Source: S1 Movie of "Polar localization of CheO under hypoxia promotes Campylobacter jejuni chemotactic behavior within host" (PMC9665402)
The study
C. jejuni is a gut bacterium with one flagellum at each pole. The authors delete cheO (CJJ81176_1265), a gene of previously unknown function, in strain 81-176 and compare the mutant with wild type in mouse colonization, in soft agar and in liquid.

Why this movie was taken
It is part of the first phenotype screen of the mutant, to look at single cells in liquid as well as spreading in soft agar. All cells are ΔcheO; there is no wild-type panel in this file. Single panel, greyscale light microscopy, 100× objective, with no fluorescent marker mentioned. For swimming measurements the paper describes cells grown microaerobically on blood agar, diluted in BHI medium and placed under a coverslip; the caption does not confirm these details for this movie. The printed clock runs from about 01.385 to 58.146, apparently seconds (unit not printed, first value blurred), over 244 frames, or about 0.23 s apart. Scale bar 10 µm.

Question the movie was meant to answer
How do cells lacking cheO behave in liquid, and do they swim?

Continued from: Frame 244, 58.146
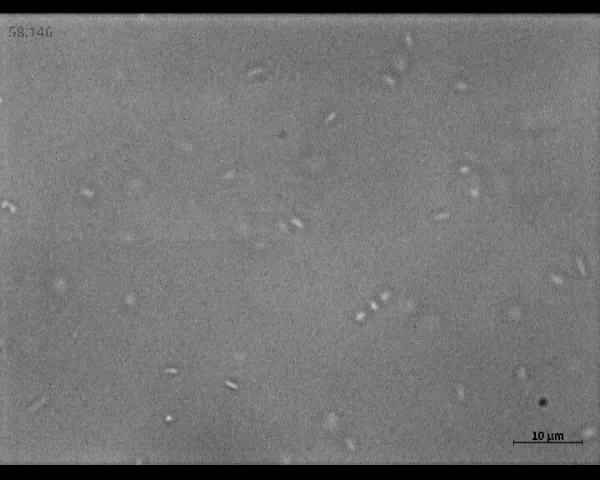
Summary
*C. jejuni* swims by turning a flagellum at each pole with ion-driven motors; the chemotaxis proteins control reversals. These ΔcheO cells, mostly short rods, behaved as a mixed population. Most free rods were replaced within seconds from the first views to 58.146, while slow free cells beside them argued against bulk flow. A long cell glided at roughly 20 µm/s near 16.607. A file of four covered about 63 µm between about 18.1 and 21.269, and a file of three crossed the field by 25.710, both near 20 µm/s.

A cluster at the upper left turned about once a second or faster, froze from about 13.05 to 18.8, resumed after other cells touched it, and by 25.710 had given way to a pair that turned clockwise about half a turn per second until 35.4. One partner then left, and the site was empty by 39.1. A second attached pair nearby only rocked from about 38 and came loose near 42.8. The tethered rod pivoted both ways and was gone by about 47. A linked pair near mid-field (35.6–38.3) went back and forth along its axis, and a single rod turned back at 42.8 and swam on.

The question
The movie answers this partly. It shows clearly that many cells lacking CheO swim in liquid, so CheO is not essential for propulsion. The best evidence is the long cell near 16.607 and the two files between about 18.1 and 25.710; slow free cells beside the files make flow an inadequate explanation. Some cells are slow, attached or linked. The turn-backs near 36–38 and 42.8 suggest that swimming direction can still reverse. The movie cannot say whether speed, the motile fraction or reversal rate is normal, because there is no wild type, fast cells outrun the quarter-second sampling, and cells change depth. No gradient was tested, and this file does not show soft-agar spreading, so it cannot explain any defect there.

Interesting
1. Files of cells swim as units (18.1–25.710). They may be unseparated daughters, adhering cells, or one long spiral filament seen as beads where its turns cross focus. One file of four paused and backed about 1 µm near 23.1–23.7 before going on. I am fairly sure they are linked, unsure how. Membrane dye, z-stacks and wild-type counts would test this.

2. Attached groups turned for seconds, then stopped and restarted: the cluster froze for nearly 6 s without even rocking, and its successor pair turned one way for over 9 s. Motor drive is probable and pinning at a second point is my best guess for the freeze; a switching bias is only a guess. High-speed recordings of many tethered ΔcheO, wild-type and ΔcheY cells, with labelled flagella, would help.

3. Sharp bodies in the plane fell from about 50 to under 20, mostly after about 30 s, although held cells stayed as contrasted as at the start. The decline looks real for this plane; its cause is unknown. Cells may leave it in response to oxygen, lose drive and settle, or simply redistribute. Repeated counts through depth, under controlled oxygen and with wild type, would decide.

